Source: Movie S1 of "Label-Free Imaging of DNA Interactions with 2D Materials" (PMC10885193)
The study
The authors use interferometric scattering (iSCAT) microscopy, which needs no dye, to film single long double-stranded DNA molecules in liquid at the surface of hexagonal boron nitride (hBN), a flat 2D crystal, either pristine or patterned with a focused ion beam.

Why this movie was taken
It is the example of 20 kbp dsDNA on pristine, unpatterned hBN. There are no cells and no fluorescent markers. Grey level reports interference between light scattered by the sample and light reflected at the liquid-solid interface. The static background has been removed with a temporal median filter, so mid-grey is background and signal can be brighter or darker than it; the sign depends on height above the surface. The estimated radius of gyration of this DNA is 337 nm. Single panel, about 3.4 µm wide, with large pixels; about 11 ms per frame (90.5 Hz), clock printed from 0 to 187 ms. Scale bar 1 µm.

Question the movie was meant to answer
How does an unlabelled DNA molecule appear and behave at the hBN surface over time, in position, shape, size and contrast?

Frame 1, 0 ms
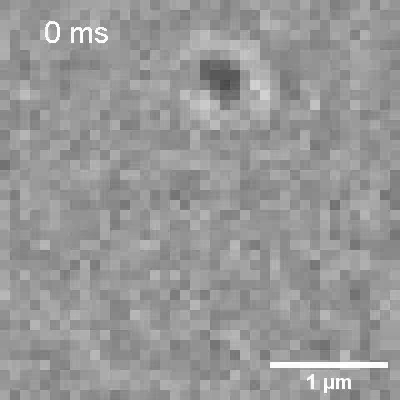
The system is a single 20 kbp double-stranded DNA molecule in liquid against pristine hBN, an atomically flat crystal. Stretched out, the duplex would measure nearly 7 µm, but thermal agitation folds a chain this long into a loose random coil that constantly changes shape; the estimated radius of gyration of 337 nm implies a coil roughly 0.7 µm across. The phosphate backbone is negatively charged, so how strongly the coil is held depends on the ions in solution and on weak contacts with the surface. Because the DNA is detected by its own scattering, the movie can test whether the molecule sticks, slides along the crystal or drifts back into the liquid.

At 0 ms one molecule, presumably the DNA coil, lies within detection range of the surface, giving a dark core about 0.35–0.4 µm across, slightly elongated, inside an uneven bright ring. The core suggests a compact coil rather than a stretched strand, though the ring is probably an interference fringe, so its width is not the coil's outline. The rest of the surface shows only noise, with no second molecule evident. The median filter removes anything stationary, so this visible signal favours a mobile or recently arrived molecule; one frame cannot tell which.

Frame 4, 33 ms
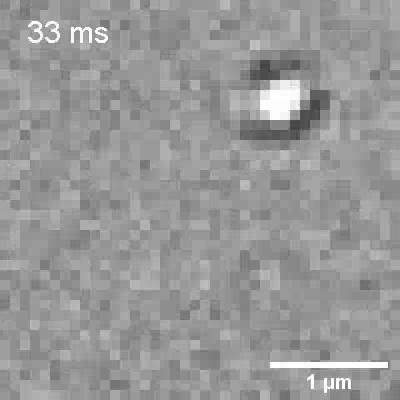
The DNA coil is mobile, and thermal motion is probably carrying it both along the crystal and vertically. Its centre shifts about 0.5 µm in 33 ms, in uneven steps of roughly 0.25, 0.4 and then 0.1 µm with a change of direction. This settles the earlier question: the molecule is not pinned here. Such steps are about what free diffusion of a 20 kbp coil would give (roughly 1 µm²/s), although three steps cannot exclude brief contacts with the hBN or flow.

The core turns from dark to weakly bright by 11 ms, then strongly bright by 22 ms, as the ring darkens. The coil has probably changed height by around a hundred nanometres, comparable to its own size, but the sign alone cannot say whether it rose or sank. Compaction could add to the brightening. By 33 ms the dark ring opens on the trailing side, where a faint extension appears, perhaps a lagging loop of chain, though interference could also produce this asymmetry.

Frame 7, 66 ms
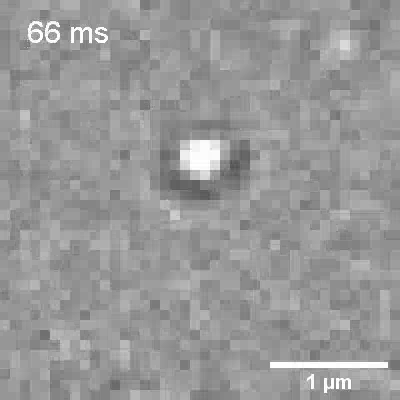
A second DNA coil has probably come into range beside the first at 55 ms, or one coil has opened across different heights. At 44 ms the DNA is compact, with a round bright core in a closed dark ring, so the possible trailing loop at 33 ms was at most fleeting. By 55 ms the signal has split into an elongated bright lobe and a dark spot about 0.4 µm away, each partly flanked by fringes of the opposite sign. Two coils at different heights would look like this, and so could one stretched chain whose two parts lie at different heights.

By 66 ms one bright core remains, on the side where the dark spot appeared and nearly 1 µm from the 44 ms position. If one chain did this, it opened and regathered within about 20 ms. That is quick for a coil expected to relax in some tens of milliseconds, scaling down from 144 ms measured for linear 42 kbp DNA (PMC4205855). The displacement is about three times what 1 µm²/s predicts for 22 ms, so flow may contribute, or the core may be a different molecule from the one seen at 44 ms. A faint bright spot about 1.5 µm away, somewhat stronger than background fluctuations, hints at further DNA near the surface. Nothing here is held in place.

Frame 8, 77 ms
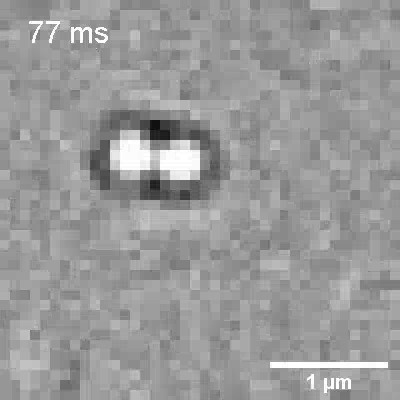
Two DNA coils probably now lie side by side near the hBN, although one chain spread into two dense segments remains possible. Within 11 ms the single compact core becomes two bright lobes about 0.4 µm apart, spanning roughly 0.75 µm inside one shared dark ring. One lobe stays within about 0.2 µm of the former core while the other appears farther out. That fits a second coil arriving, or the chain extending mainly in one direction. An extension this size is within the normal fluctuations of a coil with a 337 nm radius of gyration, so size does not decide it.

Signal strength is more telling. The bright cores are saturated, but the dark fringes are not, and they show each lobe scattering about as strongly as a whole single coil did at 22–44 ms. A chain that shared its DNA between two segments should give each about half. One chain could approach this total only if it had flattened to a uniform height, so that less of its signal cancelled. Unlike at 55 ms, both parts are bright, which suggests similar heights, although interference sign repeats with height.

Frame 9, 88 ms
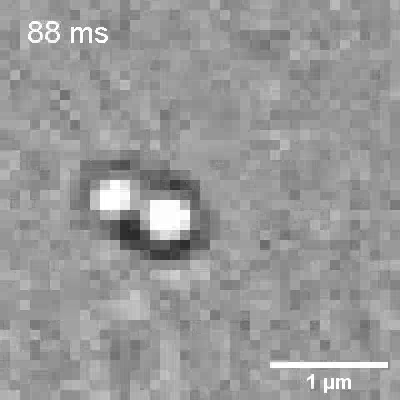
The DNA keeps its two-part form while the whole assembly moves about 0.45 µm across the hBN in 11 ms, mostly sideways to its long axis. Both bright lobes shift the same way, by roughly 0.4 and 0.5 µm, while their separation grows from about 0.4 to 0.5 µm and the axis joining them turns by about 15°. Neither end acts as a fixed anchor. The shared travel is what two joined segments of one chain would show. However, each lobe still scatters about as strongly as a whole single coil, which fits two neighbouring coils carried along together.

The two-lobed form persisting over two frames makes a jump during the exposure an unlikely explanation. One lobe is now smaller than the other, so the two may have changed height relative to each other, or DNA may be passing between segments of one chain. The step is about twice that expected at 1 µm²/s, so drift remains possible. A faint bright patch has also appeared a little under 1 µm away, perhaps another DNA molecule at the limit of detection.

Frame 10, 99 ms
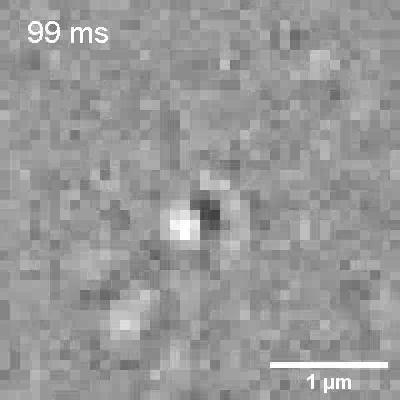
The DNA near the surface has probably changed height unevenly, so that its parts now scatter out of step and partly cancel each other. Within 11 ms the two strong bright lobes and their shared dark ring give way to one smaller bright core, about 0.25 µm across, beside a dark spot about 0.25 µm away. The core lies only about 0.15 µm from the former larger lobe, so it may be the same coil or dense segment, while the other lobe is no longer visible where it was. That part may have been drawn in, risen or sunk through a null in contrast, or spread too thinly to detect. The weaker signal need not mean that DNA was lost.

A bright–dark pair also appeared at 55 ms, so unequal heights recur, whether within one fluctuating chain or between two coils. The faint bright patch hinted at 88 ms is now clearly stronger than background fluctuations and lies about 0.95 µm from the core. It is probably a separate DNA molecule, since it was already present beside both lobes at 88 ms and lies farther out than one coil of this size would usually reach.

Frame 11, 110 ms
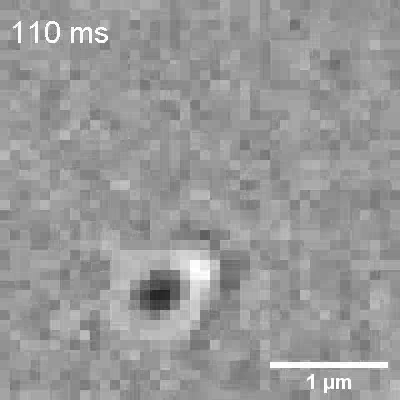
Two DNA coils at different heights now explain the pattern about as simply as one regathered coil. Within 11 ms the small bright core and its dark partner are replaced by a dark core about 0.4 µm across inside a broad bright ring, much like the 0 ms state. The ring is far brighter on one side, where a spot lies about 0.4 µm from the core. A dark rim lies beyond that spot, as if it carried a fringe of its own, so it is probably a second scatterer rather than only part of the ring.

If one coil moved from the previous bright core to the dark core, it stepped about 0.6 µm, roughly three times that expected at 1 µm²/s. Alternatively, the separate faint patch of 99 ms moved about 0.4 µm and became the dark core, while the bright core moved about 0.4 µm and became the bright spot. Those two steps are less extreme, and they also account for the patch no longer being visible on its own. A single chain that already reached that far and contracted toward the patch is still possible. The return of a strong signal suggests that the dim 99 ms frame reflected height and cancellation more than loss of DNA.

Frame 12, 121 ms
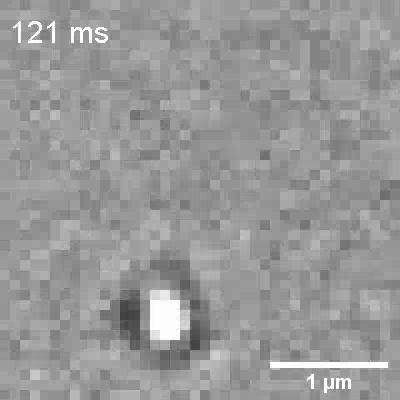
The DNA signal is now one compact coil, which has probably moved vertically while travelling little along the hBN. Within 11 ms the dark core and its lopsided bright ring give way to one strongly bright, slightly elongated core, about 0.3 by 0.45 µm, inside a dark ring. A height change of around a hundred nanometres could reverse the sign, and diffusion at about 1 µm²/s covers that in one frame, though the direction remains unknown. The core lies only about 0.2 µm from the former dark one, the sideways step expected at that rate, so this interval needs neither flow nor directed sliding.

No separate bright partner remains, and the strength of the fringe is that of a single coil. If the partner was an outlying segment, the chain has drawn it in; if it was a second coil, that coil has moved to a height or distance where it no longer shows, or lies too close to resolve. The frame therefore does not choose between one molecule and two. The slight elongation could be residual stretching or motion during the exposure.

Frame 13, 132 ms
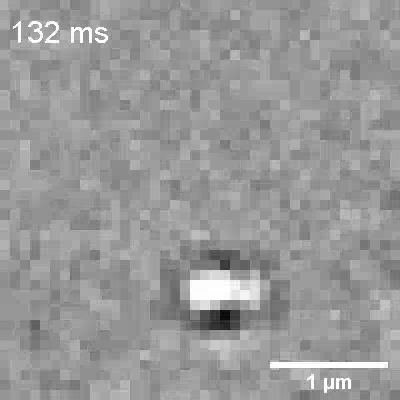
The DNA coil has probably stretched out roughly parallel to the hBN, or been joined by a second coil partly overlapping it, while the signal's centre moves about 0.5 µm. Within 11 ms the compact core becomes a bright band about 0.6 by 0.3 µm, with its long axis nearly perpendicular to the previous slight elongation. Internal rearrangement of a flexible chain, or a new neighbour, explains this more readily than rotation of a fixed shape. The band tapers in brightness toward its leading end, perhaps where less DNA lies or where DNA sits at a different height.

The surrounding dark fringe deepens on both flanks, most strongly at a spot about 0.25 µm from the band's centre. Two sources about 0.3 µm apart, each with its own ring, would overlap and darken there, so no part need have the opposite sign. Because the band lies roughly along the direction of travel, motion during the exposure could lengthen it, but would not readily create so localised a dark spot. The step is about 2.5 times that expected at 1 µm²/s, after an ordinary one, so steady flow alone fits poorly; an arriving second coil would also shift the apparent centre.

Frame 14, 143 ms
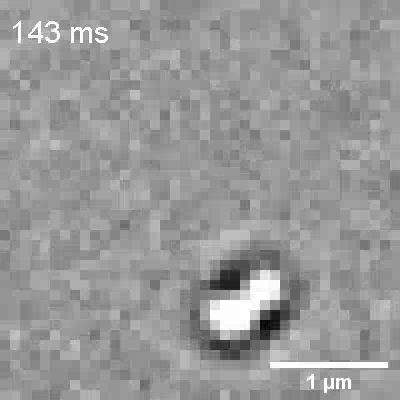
The DNA has resolved again into two lobes, as at 77 and 88 ms, and two closely spaced coils fit its strength better than one opened chain. The band of 132 ms becomes two bright lobes about 0.4 µm apart, one larger, joined by a bright waist and spanning about 0.8 µm. The centre moves only about 0.2 µm, what diffusion at 1 µm²/s predicts, while the long axis turns by about 40°. The larger lobe shifts about 0.3 µm and the smaller about 0.15 µm, so swivelling or relative motion dominates, with neither end fixed.

Both lobes being strongly bright suggests similar heights. The dark fringe shows each scattering at least as strongly as the whole coil did at 121 ms, whereas a chain divided in two should give about half in each. A single chain lying unusually flat, so that little of its signal cancels, is the main alternative. Dark patches flank the waist on both sides, where the lobes' fringes would overlap. The bright waist does not establish a strand of DNA between the lobes, because two blurred cores this close would merge there too.

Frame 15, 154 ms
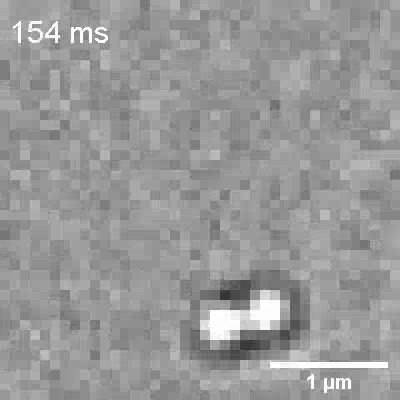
The DNA keeps its two-part form and mainly swivels near the hBN. The lobes remain about 0.4 µm apart while the line joining them turns by about 20°, a turn that ordinary thermal rotation of a coil this size could produce in 11 ms. The pair's centre moves only about 0.12 µm, roughly half the step expected at 1 µm²/s. One short step, after an ordinary one, is no sign of closer surface contact, and both lobes still shift, so neither is pinned.

The waist has dimmed, the larger lobe has shrunk and the two are more equal. The total signal falls by about a quarter to a third, so a change of height, which alters how strongly the DNA scatters, is more likely than a simple transfer of DNA between segments. Two independent coils would typically shift about 0.3 µm relative to each other per frame; these shift only about 0.15 µm, which modestly favours one tethered chain. Against that, each lobe is still nearly as strong as a whole single coil. The dark patches turn with the waist and become shallower as it thins, supporting overlapping fringes rather than separate segments.

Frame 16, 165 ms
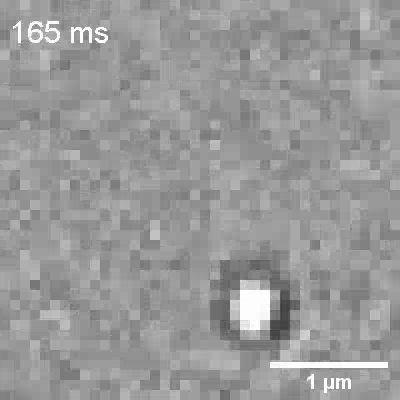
The DNA signal returns to one compact coil, either because a second coil has dropped out of detection or because one chain has drawn its two parts together. Within 11 ms the paired lobes and waist give way to a single bright core, about 0.25 by 0.4 µm, inside a closed dark ring. The core lies roughly 0.1 µm from one former lobe and 0.3 µm from the other. It could be the nearer coil after a small step, with its partner gone, or a chain whose elasticity pulled both ends inward.

The total signal falls to about half and now matches a single coil. That is the drop expected if one of two coils moved to a contrast null or away from the surface. A single chain gathering at constant height should instead keep its total, although one that became taller would cancel part of its own signal. Full regathering within 11 ms would also be quick for a chain expected to relax in some tens of milliseconds.

The contrast stays bright, so the remaining coil shows no large net height change. The centre moves only about 0.12 µm, a second small step, which is too few to establish closer contact with the hBN.

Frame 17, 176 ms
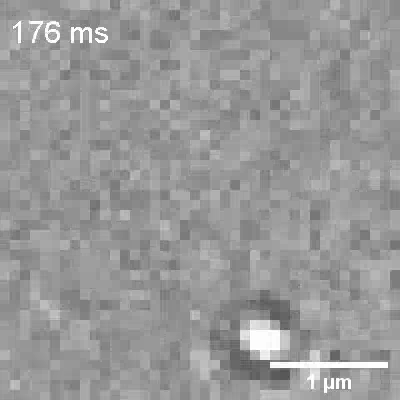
The DNA remains one compact coil and moves freely across the hBN, probably by ordinary diffusion. Its bright core shifts about 0.28 µm in 11 ms, only slightly above the 0.2 µm expected at 1 µm²/s. After two shorter steps, this shows no lasting hold by the surface; chance explains the short steps just as well as brief contact.

The core goes from about 0.25 by 0.4 µm to a slightly shorter shape, now elongated roughly across its former long axis, so the chain is probably still rearranging inside the coil. The motion runs largely across the new elongation, so blur along the path is unlikely to have caused it. The saturated area shrinks and the dark ring becomes shallower and opens on one side, which may reflect a small height change or looser packing rather than lost DNA. No second lobe re-emerges, so two coils merely overlapping at 165 ms is less likely; a second coil, if there was one, is now out of detection range.

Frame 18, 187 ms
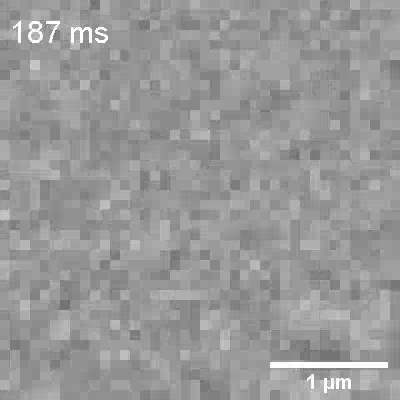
The DNA has almost dropped out of detection, most likely because it changed height and its signal fell near a contrast null or began fading into the liquid. Within 11 ms the strong compact core is gone, leaving a faint dark patch about 0.5 µm away with a weak bright band beside it. Both are stronger than background at that place in the earlier frames checked, so they are probably the coil with its sign reversed and much dimmed. Diffusion at about 1 µm²/s gives roughly 0.15 µm of vertical travel per frame, enough to reach a null without going far, and strong signal returned after the weak 99 ms frame.

If the patch is not the coil, the DNA could also have left the field, since the nearest edge was only about 0.5 µm away and it has made steps that long. Sudden sticking is less likely, because the median filter would erase it only if it stayed put for much of the filter window. No strong second signal remains, but a coil that is merely at the wrong height would not show, so this does not settle how many molecules were present. The movie ends here, so permanent release from the hBN cannot be established.

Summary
The movie follows one or two 20 kbp DNA molecules in liquid near pristine hBN. Thermal motion moves and reshapes each flexible chain, while competition between solvation, ions and surface contact should set how long it stays. A coil starts as a dark core at 0 ms, turns bright by 22 ms and is followed at 55 ms by separate bright and dark parts. Two bright lobes about 0.4 µm apart appear at 77–88 ms. The signal weakens at 99 ms, with a separate faint patch about 0.95 µm away, reverses to dark at 110 ms and is compact and bright at 121 ms. The two-lobed form returns at 143–154 ms, then gives way to one core by 165 ms. Contrast reversals probably reflect height changes. Each lobe is about as strong as a whole single coil, so a second molecule passing through is at least as likely as one chain opening and regathering. The main signal travels about 2 µm net by 121 ms without lasting attachment, and at 187 ms only a faint dark trace remains.

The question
Partly answered. Unlabelled DNA appears as a submicrometre spot with an opposite-sign interference ring, clearly distinct from background. Its position changes in irregular steps of about 0.1–0.6 µm per 11 ms, with no persistent pinning. Its form alternates between single cores (0, 121, 165 ms) and two lobes (77–88, 143–154 ms), and its contrast reverses (0–22 and 99–121 ms) before nearly vanishing at 187 ms. Position and contrast changes are clear. Real size, height and DNA mass are not, because fringes, limited resolution and saturation intervene. The movie cannot give the number of molecules with certainty, or say whether the DNA left the surface at the end.

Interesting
The two-lobed state recurs with similar spacing, about two frames each time. Judged from the unsaturated dark fringes, its total signal is roughly twice that of a single coil, and it halves when one core returns at 165 ms. This favours two coils over a dumbbell-shaped chain sharing its DNA between two ends. Confidence is moderate, because signal also depends on height and a flattened chain would cancel less of it. Dilution, unsaturated recording and end-labelled fluorescence would test it.

The signal travels about 2 µm in 121 ms, whereas free diffusion at 1 µm²/s predicts about 0.7 µm. Flow, shape-driven shifts of the apparent centre, or following one molecule and then another could contribute. Shape alone can matter: for linear 42 kbp DNA, tracking the centre gave 2.3 µm²/s where an area-based method gave 1.0 (PMC4205855). I am fairly sure of the excess, not its cause. Many trajectories, inert tracer particles and stopped flow would separate these.

No molecule shows lasting adhesion over 176 ms, suggesting weak attraction to hBN under these conditions. Confidence is low from so few molecules, and the median filter would hide stuck DNA. The study's companion movie has fewer strong signals with 50 mM KCl than in deionised water, so salt matters. A wider salt and magnesium series, raw data beside filtered data, and independent height measurement would test it.

